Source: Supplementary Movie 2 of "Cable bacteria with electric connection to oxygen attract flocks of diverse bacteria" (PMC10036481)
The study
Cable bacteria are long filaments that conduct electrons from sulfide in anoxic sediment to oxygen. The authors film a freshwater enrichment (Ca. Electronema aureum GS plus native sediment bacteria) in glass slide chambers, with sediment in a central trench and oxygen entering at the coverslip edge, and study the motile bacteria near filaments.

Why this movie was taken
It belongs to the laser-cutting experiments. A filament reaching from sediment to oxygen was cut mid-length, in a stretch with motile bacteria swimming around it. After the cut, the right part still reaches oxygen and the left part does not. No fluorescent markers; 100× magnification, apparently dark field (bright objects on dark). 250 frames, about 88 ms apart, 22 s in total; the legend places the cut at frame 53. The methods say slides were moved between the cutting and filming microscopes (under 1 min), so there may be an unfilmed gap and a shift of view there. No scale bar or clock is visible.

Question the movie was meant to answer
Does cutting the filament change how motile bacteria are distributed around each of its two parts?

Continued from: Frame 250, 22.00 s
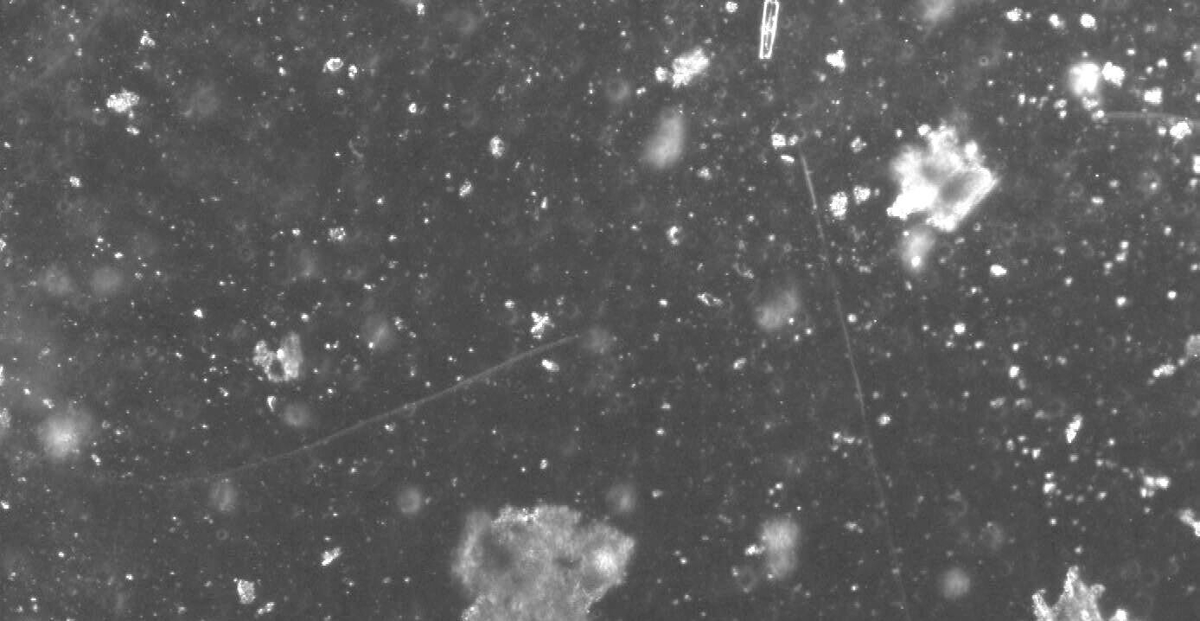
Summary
Cable bacteria carry electrons from sulfide-oxidising cells in anoxic sediment to oxygen-reducing cells at the other end. Native motile bacteria may use this wire as an electron sink, perhaps through diffusible shuttles. From 0 to 4.59 s the filament is intact and swimmers form a steady, constantly changing crowd around it, densest along its sediment-side stretch (about nine times the surroundings) and looser toward oxygen (about five times).

At 4.68 s, after a probable unfilmed gap, the filament is severed and the crowd on the disconnected part has already largely gone. Its remnant thins during the following seconds and merges with the surroundings by about 14 s. The connected part keeps a crowd to the end, though it thins somewhat after about 13 s. The disconnected part slides steadily toward the sediment from 4.7 to 22.0 s, with a sideways swing between 7.5 and 10.3 s. The connected part bows by 7.51 s, and its end emerges from behind the aggregate by 15.99 s and recedes toward oxygen at a similar speed. Surviving cells may be driving gliding, though pulling from outside the view is possible.

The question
Yes for the disconnected part, and largely yes for the contrast between the parts. Moving specks near the disconnected part fall from about nine times the surrounding density before the cut to two to three times at 4.9–7.1 s and to no excess by about 14 s. Beside the connected part they stay at about 5 times until roughly 11 s and at two to four times for most of the time after that. In other work too, flocks dispersed when the cable bacterium's connection to oxygen was cut (PMC9998039). Both parts had the same handling, and specks in the water alongside remain visible, so disturbance or focus alone is a poor explanation. The crowd on the connected part does not grow, so migration of cells onto it is not shown. Most of the departure fell in the unfilmed gap, only one cut is seen, and laser damage could contribute. Tracked swimmers and a sham cut beside the filament would be needed.

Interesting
1. Both severed parts slide away from the cut in opposite directions at similar, nearly constant speeds, roughly two to three filament widths per second (4.7–22.0 s for the disconnected part; by 15.99 s for the visible end of the connected one). Each piece may glide with its own living cells, perhaps reversing away from damage. The movement is certain, the cause only moderately likely to be gliding, since a steady pull or current could move filaments too: a second, blurred filament also drifts sideways, mainly between about 7 and 11.5 s. Test: compare living with killed or motility-inhibited filaments, imaging both far ends.

2. A thin remnant of the crowd lingers around the disconnected part and fades over about 10 s of film, instead of vanishing at once. The attraction may decay slowly as a local pool of oxidised shuttle is used up, or cells may simply wander off once they stop turning back. Confidence is low, since the start of the departure was not filmed. Test: cut under the filming microscope and track swimmers from the moment of the cut.

3. Before the cut, the crowd is denser along the sediment-side stretch than toward oxygen (0.00–4.59 s). Attraction may depend on local lack of oxygen, since swimmers nearer oxygen could respire directly. The difference is clear but moderate, and the explanation is a guess. Test: map swimmers with oxygen microsensors while shifting the oxygen front.

